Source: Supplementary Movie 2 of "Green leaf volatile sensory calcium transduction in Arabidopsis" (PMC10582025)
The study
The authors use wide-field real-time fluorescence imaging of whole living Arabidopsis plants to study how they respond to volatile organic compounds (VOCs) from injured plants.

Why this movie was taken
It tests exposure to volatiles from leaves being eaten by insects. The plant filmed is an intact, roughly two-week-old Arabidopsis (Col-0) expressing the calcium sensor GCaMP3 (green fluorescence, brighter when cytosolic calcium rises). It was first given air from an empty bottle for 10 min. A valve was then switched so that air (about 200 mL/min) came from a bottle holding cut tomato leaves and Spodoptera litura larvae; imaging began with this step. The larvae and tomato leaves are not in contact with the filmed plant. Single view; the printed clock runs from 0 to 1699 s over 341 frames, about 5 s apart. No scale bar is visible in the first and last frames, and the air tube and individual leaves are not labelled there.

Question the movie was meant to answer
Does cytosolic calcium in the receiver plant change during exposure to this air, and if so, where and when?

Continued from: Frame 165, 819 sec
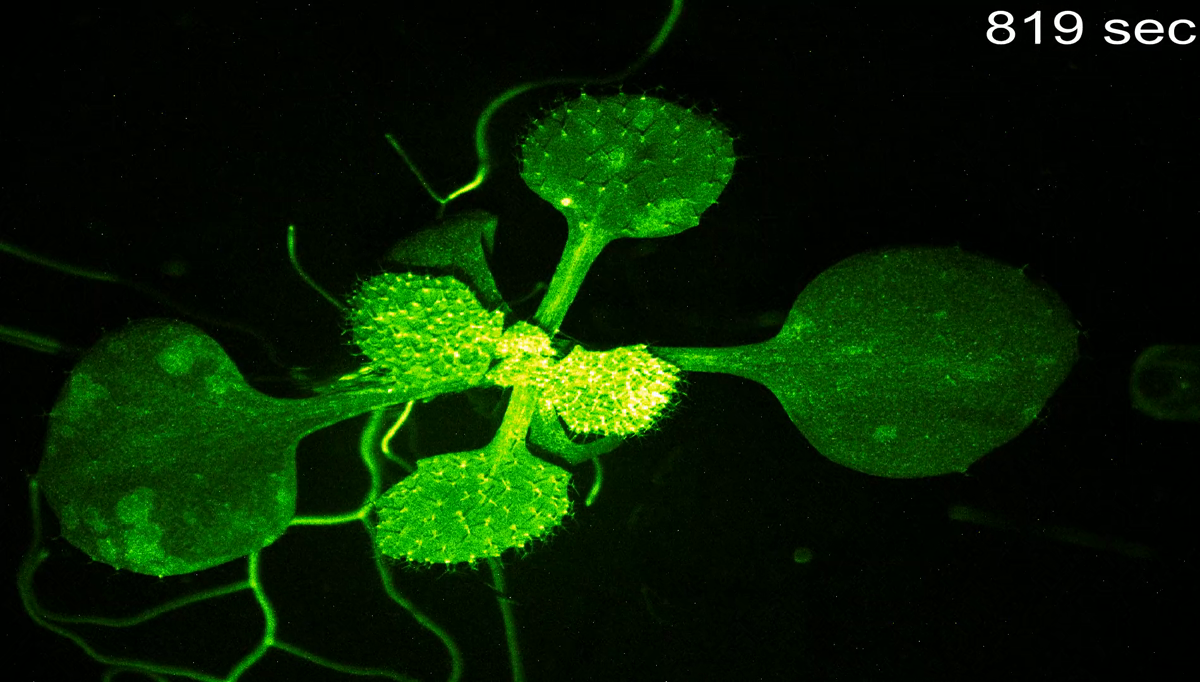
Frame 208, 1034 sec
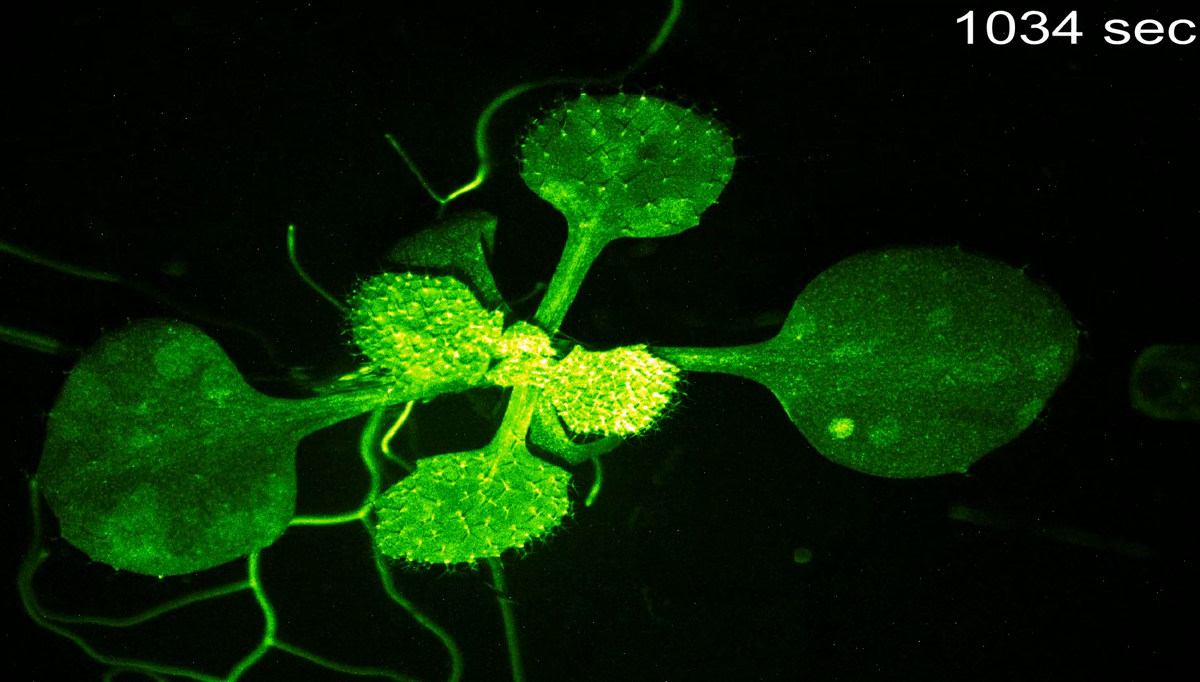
Calcium signals now show a life cycle: they ignite at a point, spread outward through neighbouring cells, then decay. The tube-side leaf gives the clearest case. A pinpoint of GCaMP3 signal appears at about 925 to 929 s beside its older, dimmer spot, and by 1034 s it has grown about threefold in radius into the brightest disc on that blade, while the older spot has widened and stayed faint. In the upper young leaf, the bright spot near the petiole hollows out by about 840 s into a small ring whose centre is almost back to its starting level by 865 s. That ring hardly widens but lasts until after 980 s, as if the first cells are pumping calcium out while a few cells around them stay active.

In the opposite large leaf, the first patches lose contrast partly because their cells recover and partly because the tissue between them, including the midrib region, is now brightening. The blade as a whole is still gaining signal, so the response is spreading rather than subsiding. The small leaf beside the apex peaks in its outer half at about 950 s.

Round growth from a point fits a signal relayed between cells, or volatile diffusing from one entry site, possibly a stoma. Sites firing minutes apart suggest local thresholds rather than one leaf-wide trigger. The roots remain steady.

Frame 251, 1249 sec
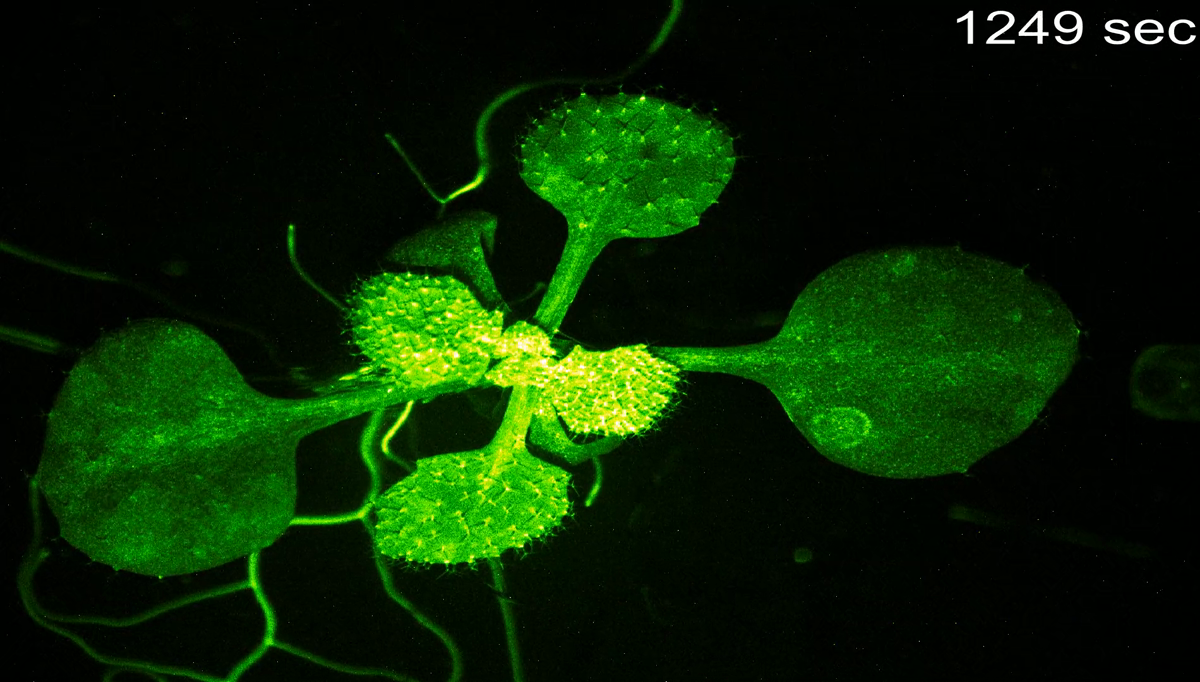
The tube-side leaf now shows its calcium response travelling outward as a ring: cells at the edge are entering their rise while those at the centre recover. Its GCaMP3 front keeps widening at an almost constant rate until about 1200 s, the centre begins to dim at about 1140 s, and by 1249 s a thin ring is roughly twice its 1034 s width, about a fifth of the blade's length. The older neighbouring spot fades. This supports the earlier idea of early responders pumping calcium out, and their recovery during continued exposure suggests at least temporary desensitization.

The constant pace favours a cell-to-cell relay, because a substance spreading by diffusion from one point should slow with distance, as radial waves from wounds and touch do (PMC9586480). If the blade is about 4 mm long, the front moves near 1 µm/s, like the concentric waves that spread from a flicked trichome (PMC8904797).

The upper young leaf fires a new, smaller site in mid-blade: it starts at about 1135 s, peaks near 1155 s, is a faint ring by about 1200 s and is gone by 1249 s, so sites differ greatly in duration. Its basal glow subsides. The opposite large leaf's old patches fade, but a band along its midrib brightens, holding the blade near its maximum. A faint spot appears near the tube-side leaf's far margin, and the partly hidden cotyledon below the small leaf brightens, so ignition continues. The roots stay steady.

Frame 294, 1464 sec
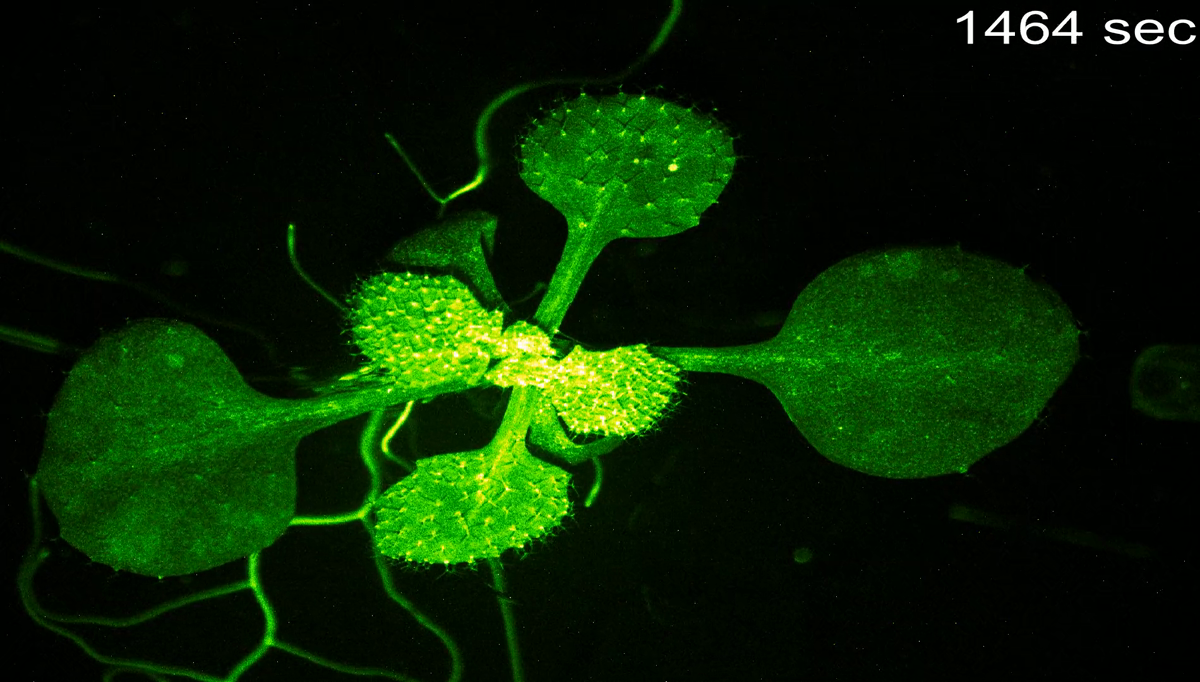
The ring-shaped calcium response in the tube-side leaf dies out instead of crossing the blade. Its GCaMP3 edge hardly advances after 1249 s, breaks into faint arcs by 1319 s and is gone by 1359 s, so the last responding cells have cleared their calcium and their neighbours have not taken over. Cells farther from the origin had risen less and less: those near the final edge reached only about a tenth of the central rise. A front that kept a steady pace while its strength fell best fits a relay that weakens with distance, though a substance thinning below threshold could also set the limit.

New sites still ignite. At about 1450 to 1455 s the upper young leaf gains two compact spots in mid-blade, one much brighter, probably small clusters of cells, perhaps at trichome bases. This onset is far faster than the ring's growth; touched trichomes elsewhere start calcium waves (PMC8904797), so airflow is an alternative to odour for such points.

In the opposite large leaf, the site that was among the first to respond fires again: it had faded almost to its surroundings by about 1280 s, starts to brighten at about 1325 s and is a distinct spot by 1464 s. Those cells had not lost the ability to respond. Faint patches linger near the tube-side leaf's far margin, and signal creeps from the lower young leaf's petiole into its midrib. The roots stay steady, so responses remain local and confined to the shoot.

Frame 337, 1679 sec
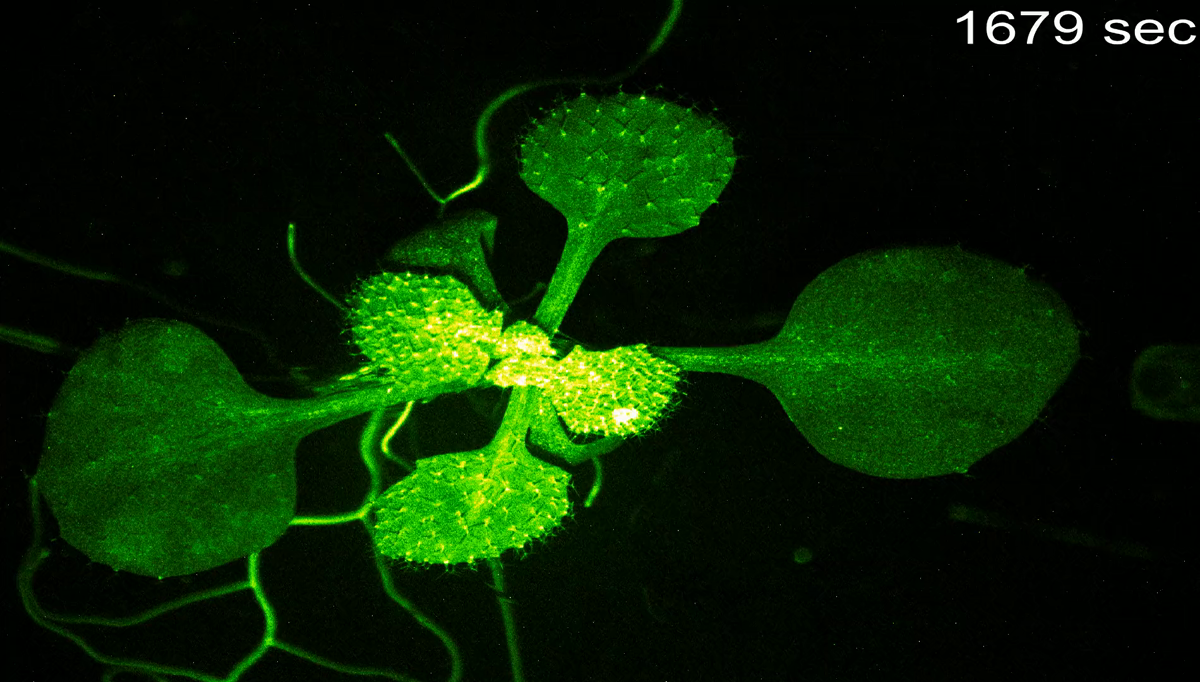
The calcium response burns out in one young leaf and ignites again in a still younger one. In the upper young leaf, the stronger of the two spots widens into a small disc by 1485 s, is brighter at its rim than its centre from about 1500 s, fades by 1609 s and is nearly gone by 1650 s. Its weaker neighbour is nearly gone by 1499 s. Growth to more than ten times its first area makes a lone cell unlikely: surrounding cells joined in, then cleared their calcium. This three-minute cycle stays far smaller than the tube-side leaf's ring, again suggesting a limited trigger.

The small leaf beside the apex, on the tube side, had shown only a broad rise and fall in its outer half; it now fires its first compact site at about 1630 s. This GCaMP3 patch reaches full central brightness within about 40 s and is still widening at 1679 s. High reporter levels there may exaggerate its strength. In the opposite large leaf the site that fired twice widens and fades again, the tube-side leaf's marginal patches fade, and both large blades dim slowly. In the lower young leaf, signal continues from the petiole along the midrib into the blade. The roots stay steady. Such late, scattered ignition fits volatile reaching each site's threshold separately, although without clean-air frames here, spontaneous firing cannot be excluded.

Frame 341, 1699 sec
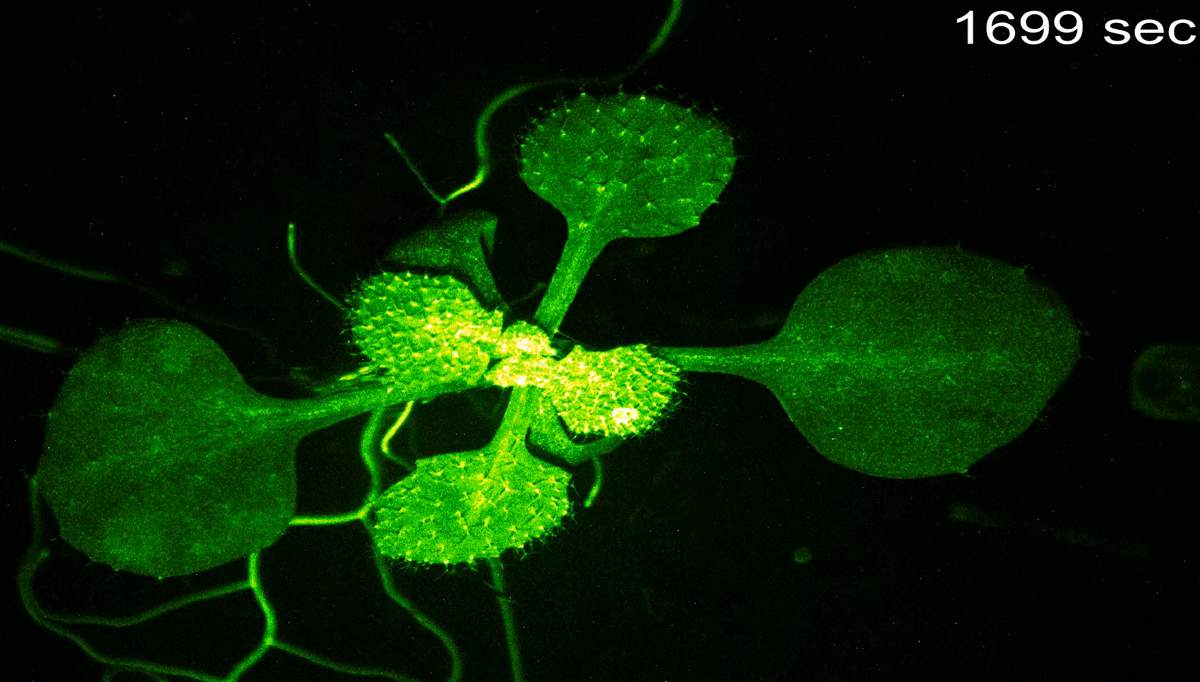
The newest site, in the small leaf beside the apex, passes from calcium entry into early recovery. The GCaMP3 rise at its centre falls by about a quarter between 1679 and 1699 s, while the cells around it hold theirs, so the brightest part of the patch already outlines a hollow core. The first cells are probably pumping calcium out while their neighbours stay active, the same order as in the earlier rings, though the movie stops before showing how far this one spreads. The other leaves and the roots are essentially unchanged.

The movie therefore ends with the response still in progress: calcium rises in this intact shoot during exposure, first in part of the small leaf and along petioles, then as local patches arising from about 430 s onward in both mature and young leaves, without a plant-wide wave. Airborne cues acting through local entry and local thresholds remain my best guess. In another film of this study, leaves shielded from the volatile showed no such patches over more than 20 min, which makes spontaneous firing less likely, although that set-up was different. This view alone cannot identify the volatile, show stomatal entry, or exclude airflow as a trigger, since the preceding clean-air period was not filmed here.

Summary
Leaf cells pump cytosolic calcium to a low level, so brief channel opening becomes a signal that GCaMP3 reports. In this intact plant, the shoot dimmed within 4 s of imaging, then brightened in one smooth rise to a plateau by about 130 s while the roots stayed level. This shared change had no local origin and recurs in a companion film with another odour source, so it probably reflects the start of imaging or airflow. From about 200 s the outer half of the small leaf beside the apex rose, and from about 270 s two young petioles; the upper one peaked near 480 s, and its signal moved slowly toward the blade. At about 430 s separate patches arose in the large leaf farther from the presumed air outlet, merged by 749 to 784 s, and gave way to wider recruitment including the midrib, so that blade stayed bright until about 1240 s. A point in the tube-side leaf ignited near 925 s, became a ring by 1249 s and vanished by 1359 s. The upper young leaf responded from about 460 s and fired compact sites near 800, 1135 and 1450 s; one large-leaf site fired again from 1325 s; a leaf beside the apex fired a compact site at 1630 s and was starting to recover at its centre by 1699 s. Cells thus probably admit calcium locally, recruit neighbours, then recover. Roots stayed steady.

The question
Partly answered. Cytosolic calcium very probably rises in the shoot during exposure: local GCaMP3 patches that grow, form rings and decay are hard to explain by illumination drift. Part of the small leaf and the petioles brighten first (200 to 480 s), then blades from about 430 s: the large leaf far from the presumed outlet, the upper young leaf, and from about 670 s the tube-side leaf. The frames at 604, 819 and 1249 s show this best. No plant-wide wave appears, and the roots show no clear change. Cause is not settled: the movie contains no clean-air period or undamaged-leaf control, and it cannot identify the active volatile or its entry route. Shielded leaves in another film of the study stay free of patches, which supports an exposure effect.

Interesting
First, the tube-side ring expanded at an almost constant pace for over four minutes, weakened, then died within the blade. Free diffusion from a point should slow, as radial wound and touch waves do (PMC9586480), so a relay that weakens with distance is the better guess. I am confident of the ring and its pace, unsure of its mechanism. Higher-magnification imaging could locate its origin relative to stomata and trichomes; mutants in stomatal closure or calcium channels could separate entry from relay.

Second, ignition was scattered over some 20 minutes, did not follow nearness to the presumed outlet, and recurred at one site about 15 minutes after its first onset. Sites may differ in stomatal opening or sensitivity, or be trichomes moved by air, since touched trichomes start concentric calcium waves (PMC8904797). Confidence is moderate. Counting sites across many plants in clean air, undamaged-leaf air and graded volatile doses would test this.

Third, petioles brightened before most blade patches, and their signal crept toward the blade. Vascular or epidermal cells might respond early, or airflow might strain petioles. Confidence is low. Tissue-specific GCaMP and matched clean airflow, with and without mechanical support, could distinguish them.

